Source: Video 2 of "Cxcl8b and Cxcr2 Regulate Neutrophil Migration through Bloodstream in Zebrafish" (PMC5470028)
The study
The authors injure the tails of living, anaesthetised zebrafish embryos, severely (caudal fin transection including a little muscle) or mildly (fin only), and test the roles of the chemokines Cxcl8a and Cxcl8b and the receptor Cxcr2 in neutrophil migration.

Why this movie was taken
It belongs to a set used to count neutrophils in circulation after severe damage at about 56-58 hours post fertilisation. If it is Video 2, the embryo was injected with Cxcl8b morpholino; the others in the set are a damaged control and a Cxcl8a morphant. Embryos are Tg(BACmpx:GFP)i114 x Tg(fli1a:EGFP)y1, so neutrophils and blood vessels are both green. Single panel, showing the caudal hematopoietic tissue region. The printed clock runs from 00:00:00 to 00:05:19 over 85 frames, about 3.8 s apart (the methods state 10.5 s). Time after injury and scale are not given.

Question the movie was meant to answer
Do neutrophils pass through the tail vasculature during the recording, and how many?

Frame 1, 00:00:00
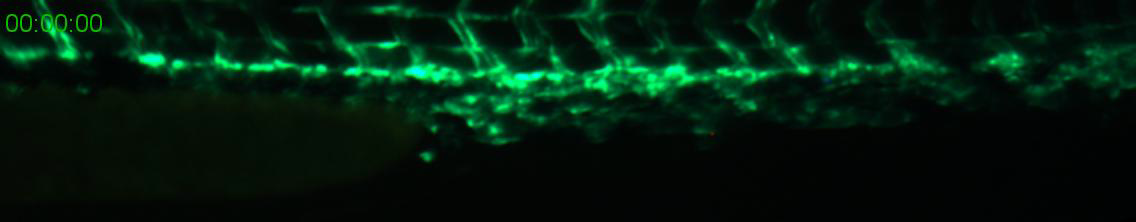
The caudal hematopoietic tissue (CHT) of this embryo is acting as a neutrophil reservoir, packed into the venous plexus just behind the tip of the yolk extension. The fli1a reporter marks endothelium: chevron-shaped intersegmental vessels rise between the somites from the axial vessels, and a mesh of caudal vein channels lies below. Blood normally runs tailward in the artery and returns headward through this plexus, whose slow sinuses house maturing blood cells. The mpx reporter marks neutrophils with the same GFP, so the compact, very bright bodies along the axial vessels and upper plexus are probably neutrophils, though overlapping vessel walls could look alike.

In other zebrafish work, Cxcl8 signalling through Cxcr2 helps release neutrophils from the CHT and guide them to wounds. Here the question is whether, after severe tail damage, they enter the circulation, perhaps with Cxcl8b knocked down. The wound is not identifiable in view.

At the start, many candidate neutrophils remain within the CHT, and one bright body sits apart beside the yolk extension tip. One frame cannot separate resident, crawling and circulating cells. Freely flowing cells could cross much of the field in 3.8 s, so they may appear only as single-frame flashes, while resident cells should persist.

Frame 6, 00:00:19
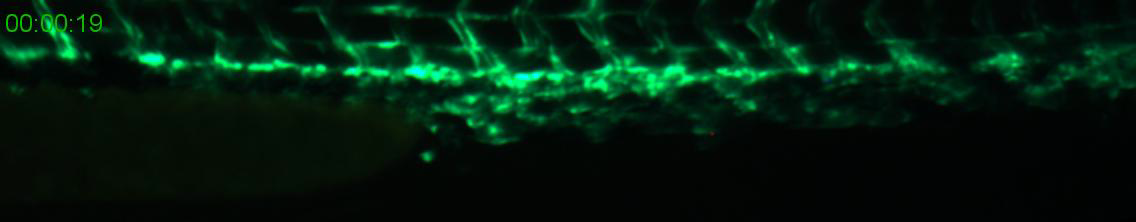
A probable neutrophil is already travelling in the blood, while most of the CHT pool stays in place. A compact GFP-positive body lies in the ventral plexus at the start, smears as it moves headward, and by 00:00:11 sits four to five somites nearer the head, close to the yolk extension. By 00:00:15 it slows and bends dorsally within the plexus. Its headward route along the venous side, and its smearing within single exposures, fit a cell carried by venous return. It pauses at both ends of the run, so it is probably touching or rolling on the vessel wall between free stretches. In other zebrafish work, neutrophils leaving the CHT round up in the vein and then roll or flow (PMC7604347).

The bright bodies along the axial vessels and the separate one by the yolk extension tip do not travel. They may be lodged or adherent neutrophils, or in some cases endothelium. From one of these axial clusters, a dim, blunt bulge begins to rise dorsally beside an intersegmental vessel, perhaps a neutrophil starting to crawl out.

Red blood cells carry no reporter, so the moving neutrophil is the first evidence of flow. It says nothing about Cxcl8b without a control.

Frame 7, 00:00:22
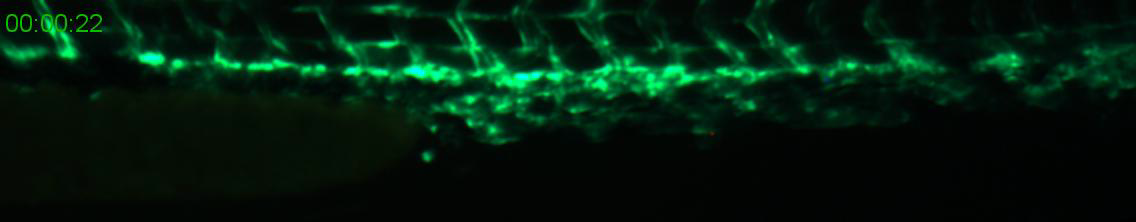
Two rounded GFP-positive bodies now lie in the venous path that were not there at 19 s, so more than one neutrophil is probably circulating. One sits in the ventral plexus well behind the yolk extension tip, the other in the vein above the yolk extension. A single frame cannot show their motion, and the second could be the cell seen travelling earlier, further along its headward route.

The change across this step is too large for 3.8 s. Both dim bodies on the upper edge of the yolk extension have shifted tailward by about a seventh of a somite and changed shape, and the bulge beside the intersegmental vessel has become a column reaching further dorsally. Several unrelated cells moving on together suggests that recording time has been left out here, so these cells were probably crawling at an ordinary pace.

The faint spot near an intersegmental vessel base above the yolk extension, steady until 19 s, is also gone. After such a gap it could have crawled away, detached or left focus, so I do not count it as a circulating cell. Most of the CHT pool keeps its arrangement.

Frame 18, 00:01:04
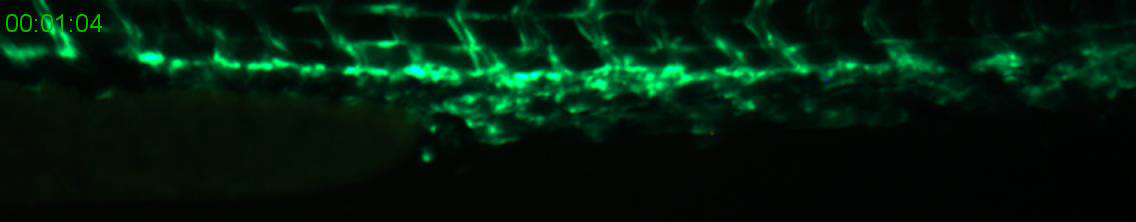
Two probable neutrophils are carried headward through the tail veins in this interval, while two others crawl on the yolk extension. The one above the yolk extension moves more than three somites headward by 00:00:38. The other leaves the ventral plexus, reaches the region below the axial vessels at 00:00:34, and there nearly stops until 00:00:49, creeping less than a fifth of a somite. It then smears again and moves on headward, becoming faint along the yolk extension. Flow, arrest and release of one rounded cell is what reversible adhesion to the venous wall would produce, although lodging in a narrow channel would look similar.

The two cells on the upper edge of the yolk extension creep tailward by about a sixth to a fifth of a somite, roughly 11-15 µm, with cycles of stretching and shortening that suggest actin-driven protrusion and rear contraction. They oppose the venous movement, so they are crawling rather than drifting. The printed clock probably understates the elapsed time, so their speed is uncertain.

Beside an intersegmental vessel, the column from the axial cluster condenses into a spot at the vessel base and then sends a thin process dorsally: probably a neutrophil leaving the CHT by crawling. Tailward travel by two cells does not prove chemotaxis.

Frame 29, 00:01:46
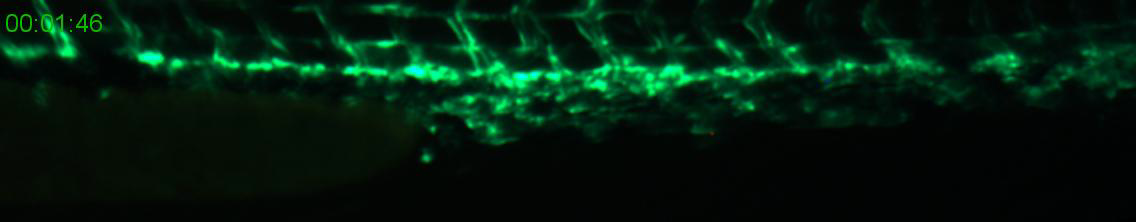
The two probable neutrophils on the yolk extension have stopped making steady tailward progress and are mainly reshaping, while another enters the bloodstream nearby. A bright body appears in the ventral plexus just behind the yolk extension tip at 00:01:38-00:01:42, trailing a smear headward, and at 00:01:46 it is gone and a faint smear lies two somites headward in the vein above the yolk extension. This is probably one neutrophil slipping from the plexus into faster venous flow, although its identity across the two frames rests on position alone.

On the yolk extension, the headward cell opens from a thin streak into a broad, dim patch, mostly by 00:01:19. It is probably flattening or turning its broad face toward us, although a move out of focus would also dim and enlarge it. The tailward cell advances slightly until about 00:01:19, then pulls in its leading end and becomes compact. Neutrophils often pause and repolarise in this way, so the earlier creep looks more like local patrolling than sustained movement to the wound.

Beside the intersegmental vessel, the cell leaving the axial cluster draws its body into the dorsal process and separates from the vessel base as a tilted, elongated body, supporting active crawling. Most of the CHT pool stays put.

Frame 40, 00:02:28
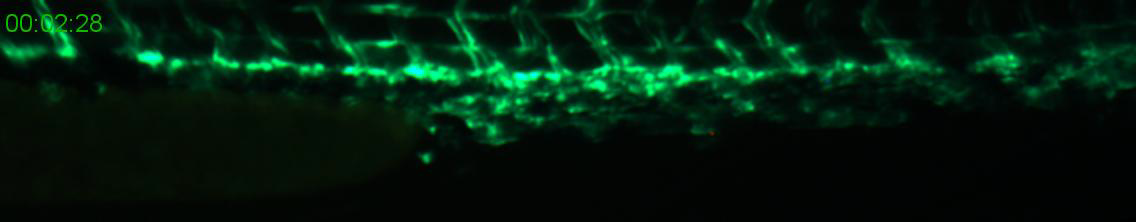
The two probable neutrophils on the yolk extension now move in different directions, while blood-borne ones continue to pass. At 00:01:50 a long, faint smear crosses the vein above the yolk extension, well over a somite headward of the one seen just before, as expected for a cell moving fast within one exposure. From about 00:02:16 a dim rounded body sits in the ventral plexus and edges headward, probably a neutrophil slowed at the vessel wall.

On the yolk extension, the headward cell resumes tailward travel: its tailward edge advances first while its rear holds, broadening the cell until about 00:02:01, and then the rear follows. By about 00:02:13 it has shifted roughly 10 µm, assuming normal somite spacing, and then largely stops. This order suggests actin-driven protrusion followed by myosin-powered rear contraction, although the cell is too blurred to show its leading edge clearly. The tailward cell instead moves a few micrometres toward the axial vessels and slightly headward. Opposed movements argue against tissue drift and against a shared, strong wound gradient steering both cells.

The cell beside the intersegmental vessel holds as an elongated body, then narrows and reaches dorsally at the end. Most of the CHT pool stays put, and any link to Cxcl8b remains untested.

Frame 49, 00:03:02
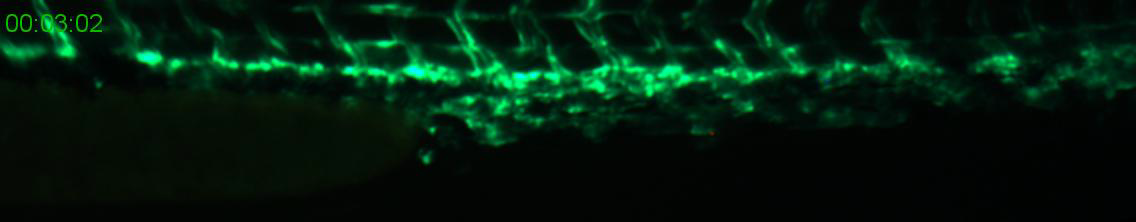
A probable neutrophil brakes to a halt beside the axial vessels in the tailward CHT. It appears faintly near 00:02:43 and moves headward by ever smaller steps, about 17, 7, 2 and 3 µm per frame if a somite is about 70 µm, until it is almost still at 00:03:02. Progressive slowing of a rounded cell along a vein fits rolling followed by firm adhesion, although a narrowing channel could also stop it.

The cell beside the intersegmental vessel has forked and climbs dorsally, so it is crawling out of the CHT through tissue or along the outside of the vessel.

On the yolk extension, the headward cell's broad patch fades in place from about 00:02:39 and is barely detectable by 00:03:02. Nearby vessels stay bright, so bleaching is unlikely, and a gradual fade does not suit a cell torn away by flow; it is probably crawling deeper. The tailward cell lies slightly further headward and toward the axial vessels by 00:02:35, but this shift falls at another probable gap in the recording; it then stays compact and nearly still.

The separate body by the yolk extension tip puts out two short lobes without leaving, supporting a live, adherent neutrophil. Most of the CHT pool holds.

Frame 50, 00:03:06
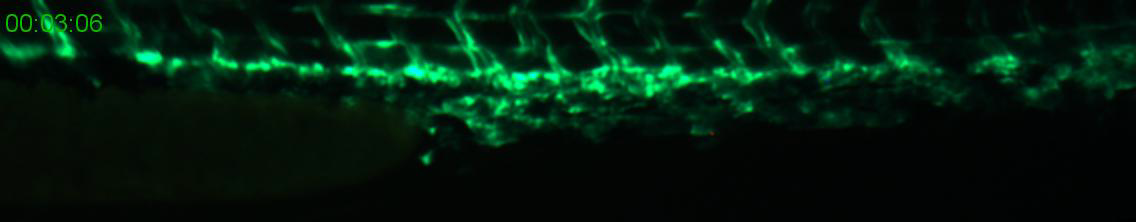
The crawling neutrophils all change at once across this step, which means that more than 3.8 s has probably passed unrecorded. The cell that was climbing beside the intersegmental vessel as a forked body is now a compact streak lying along the body axis, about three quarters of a somite dorsal of the axial vessels. Turning from across the trunk to along it suggests that it has met a longitudinal surface, perhaps the horizontal muscle boundary or a vessel running along it. In other zebrafish work, neutrophils released from the CHT crawl along the outside of trunk vessels (PMC7604347), so this is probably an exit by tissue rather than by blood.

The compact cell on the yolk extension has sent a thin process toward the axial vessels, and the faded headward cell is gone. By the yolk extension tip, the two lobes have been reduced to one, pointing toward the CHT.

Inside the plexus, a bright body at the upper rim of a venous channel is more compact and the strand joining it headward has dimmed. That may be a neutrophil withdrawing a process, but rearranged endothelium or focus would look similar. The body that had just stopped beside the axial vessels is no longer distinct; whether it flowed on is unrecorded.

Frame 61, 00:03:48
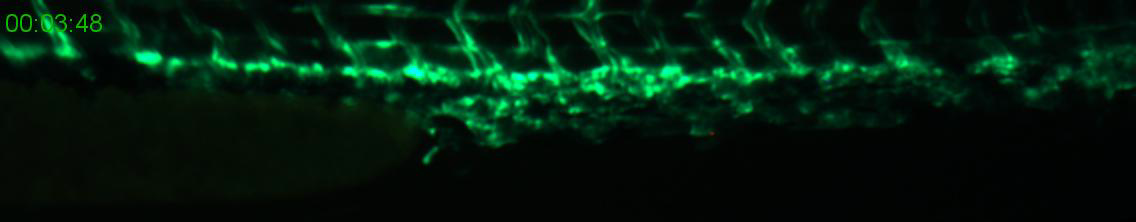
The remaining probable neutrophil on the yolk extension is crawling headward and toward the axial vessels. By about 00:03:25 it holds a thin, dim process toward the nearest intersegmental vessel base while its compact body stays anchored, and the body then begins to fill the process. By 00:03:40 the old rear position is empty and a broader, dimmer cell lies several micrometres along that path, though the last part of this move falls in another probable gap in the recording. Protrusion, new attachment, then rear release would give this order, but the speed of the catch-up cannot be judged. The cell has reversed its early tailward creep, which weakens the idea of steady guidance to the wound.

The body by the yolk extension tip extends a process toward the CHT, and its bulk starts to move into it while its far end stays attached.

The cell that left beside the intersegmental vessel stays parked as a streak dorsal of the axial vessels, so its exit from the CHT lasts. A faint smear in the vein above the yolk extension shifts headward between 00:03:44 and 00:03:48, probably another circulating neutrophil, but it is too dim to be sure. Most of the CHT pool holds.

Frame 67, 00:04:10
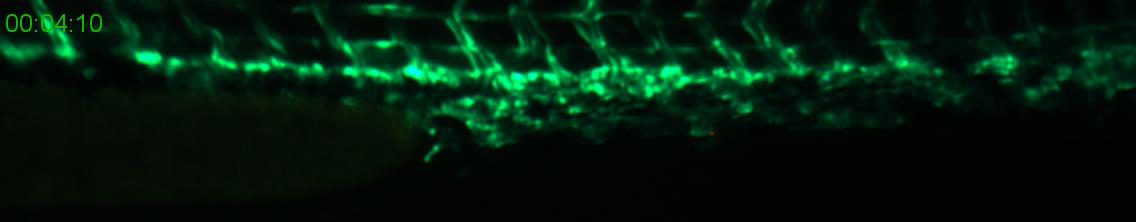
A rounded probable neutrophil slows and settles in the venous plexus below the axial vessels. It advances about a third of a somite headward by 00:03:51, then only about a sixth more by 00:04:07, becoming nearly still. Loss of speed while remaining compact fits rolling that passes into adhesion, although a tight channel could also hold it.

The body by the yolk extension tip moves its bulk toward the CHT: the far end thins while the leading end brightens and swells, shifting its centre by several micrometres. This is more than a stretched process; the cell contents are flowing into the new front, while a thin rear stays attached. That supports a crawling neutrophil over a strand of endothelium.

On the yolk extension, the crawling neutrophil draws in its tapered rear, mostly by about 00:03:59, as expected when myosin contraction pulls in the tail. It then pauses, broader and with a blunt corner facing tailward and toward the axial vessels, perhaps starting to repolarise. Its centre stays nearly fixed relative to the adjacent vessel base, so the headward run was another short bout.

The cell parked dorsally beside the intersegmental vessel stays there, and most of the CHT pool holds.

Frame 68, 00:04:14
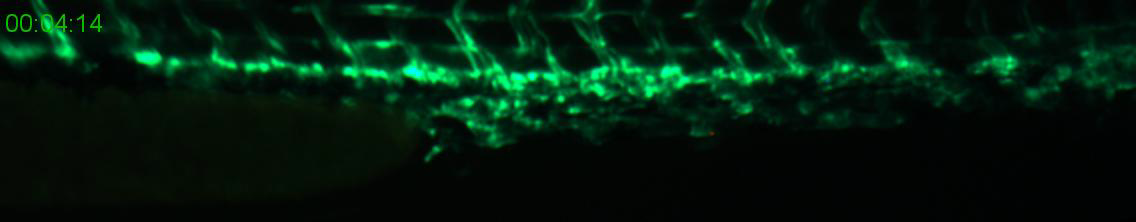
The adherent neutrophils change together across this step, so more time has probably passed here than the clock shows. The body by the yolk extension tip now has most of its bulk at the end facing the CHT, with a dimmer tail behind, continuing its slow crawl. The cell on the yolk extension has gone from a broad block to a two-lobed body slightly nearer the axial vessels, and the cell parked dorsally beside the intersegmental vessel has shortened and brightened. Each of these fits ordinary crawling over tens of seconds better than a sudden event.

Inside the plexus, a bright probable neutrophil on the upper rim of a dark channel has lost part of its headward shoulder, and a GFP-positive patch beside it has become a short upright band. Further headward, a dim smear has become a compact spot. A cell may have drawn in a process, rounded up or arrived with the blood, but overlapping endothelium carries the same GFP, so I would count none of these as circulating. Most bright bodies keep their places, which fits adhesion rather than flow.

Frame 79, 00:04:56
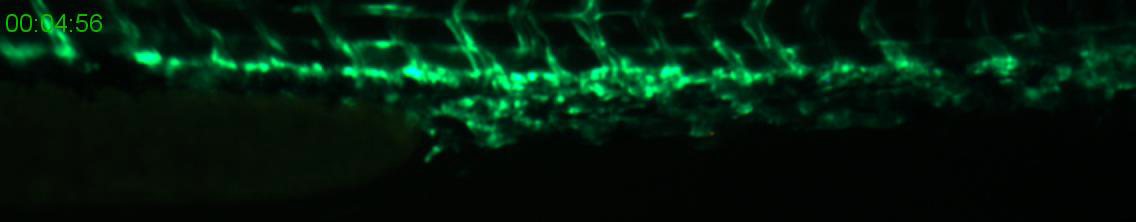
A faint, rounded neutrophil candidate is carried headward through almost the whole CHT. It enters the tailward plexus by about 00:04:14, follows the ventral vein as a smear from 00:04:22, and by 00:04:37 has passed nine to ten somites to the rear of the yolk extension; a faint body seen further headward at 00:04:45 is probably the same cell. Its steady headward course over successive frames is the clearest sign here of blood-borne transport. A second, brighter body comes headward below the axial vessels and stops abruptly by 00:04:41-00:04:45, probably by adhering to the wall.

On the yolk extension, the probable neutrophil's small tailward lobe draws out into a thin streak from about 00:04:29 and reaches farthest at 00:04:45, a few micrometres past its former edge, while its body stays in place. This supports the earlier suggestion of repolarisation, although rotation is possible in so dim a cell. Whether the new front anchors is not recorded, because from 00:04:48 the movie replays the images that began at 00:04:14. The apparent return to a compact, two-lobed form is therefore not a retraction, and the same passage should not be counted twice.

The body by the yolk extension tip stays attached, and most of the CHT pool holds.

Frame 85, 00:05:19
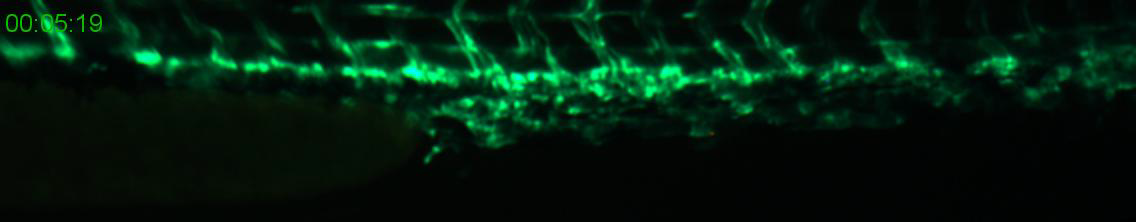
The system shows nothing new here: the movie ends by replaying the images already shown from 00:04:22 to 00:04:45. The faint body that runs headward along the ventral vein, the second body that stops below the axial vessels, and the tailward protrusion of the neutrophil on the yolk extension are the same events as before. They are not a further wave of circulating cells or a second attempt by the crawling cell, and the fate of its new front remains unknown.

Over the distinct images, at least four probable neutrophils travel headward in the veins, and three others slow or stop in the venous plexus and may be rolling or adhering. One more leaves the CHT by crawling dorsally beside an intersegmental vessel. Alongside this traffic, most of the bright CHT pool stays lodged, and the cells on and near the yolk extension crawl in short, reversing bouts. So neutrophils do pass through the tail vasculature in this injured embryo, but without a control and a reliable time base their number cannot be tied to Cxcl8b.

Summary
The CHT holds a neutrophil reserve in a venous plexus between the axial vessels and the ventral tail. In other zebrafish work, tail transection makes neutrophils leave it, round up in the vein, and roll or flow, while others crawl along the outside of vessels (PMC7604347). This embryo shows probable examples of both, while most bright bodies stay lodged.

Rounded bodies run headward in the ventral and yolk-extension veins (00:00:00-00:00:15, 00:00:22-00:01:00, 00:01:38-00:01:50, 00:04:14-00:04:45). One stops for several frames and then continues (00:00:34-00:00:53); others brake and settle (00:02:43-00:03:02, 00:03:51-00:04:07, 00:04:37-00:04:45), as expected of rolling and adhesion. One cell emerges from an axial cluster beside an intersegmental vessel, climbs dorsally, and is parked along the body axis by 00:03:06.

Two dim cells on the yolk extension first creep tailward by 11-15 µm (00:00:22-00:01:04). One later fades, probably out of focus; the other reverses headward by 00:03:40 and then protrudes tailward (00:04:29-00:04:45). A body by the yolk extension tip extends toward the CHT and moves its bulk into the new front by 00:04:14.

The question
Yes, neutrophils pass through the tail vasculature. I count at least four headward runs, or more cautiously three if cells on either side of the break at 00:00:22 are different parts of one journey, and three further bodies that slow or stop in the plexus. The authors' marked copy of this same recording flags two cells, between 00:00:00 and 00:01:04, on the paths described here.

The count is not a rate. Abrupt, simultaneous changes in many cells suggest missing time at 00:00:22, 00:02:32, 00:03:06, 00:03:40 and 00:04:14, and everything from 00:04:48 repeats 00:04:14-00:04:45. Another recording of this embryo is stamped 9 s per frame and changes at a similar rate per frame, so the printed 3.8 s is probably too short. Dim or fast cells may be missed, endothelium carries the same GFP, and with treatment uncertain nothing can be attributed to Cxcl8b.

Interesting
First, circulating neutrophils stop and sometimes restart inside the plexus. This could be selectin-like rolling and integrin adhesion, or simple lodging in narrow channels. Confidence is high for the motion, low for the cause. Fast imaging with a plasma tracer and adhesion blockade would separate these.

Second, one cell leaves the CHT by crawling beside an intersegmental vessel while others leave by blood. If Cxcl8b acts mainly on entry to the bloodstream, its loss should change the balance of the two routes. I am fairly confident of the climb, less so of whether it is inside or outside the vessel. Separate neutrophil and endothelial colours in 3D, in controls and both knockdowns, would test it.

Third, the cells on the yolk extension reverse and move in different directions (00:02:28), suggesting local patrolling with little wound guidance. Confidence is moderate for the reversals, low for the cause. Longer continuous tracking in uninjured, injured and Cxcr2-deficient embryos would test it.

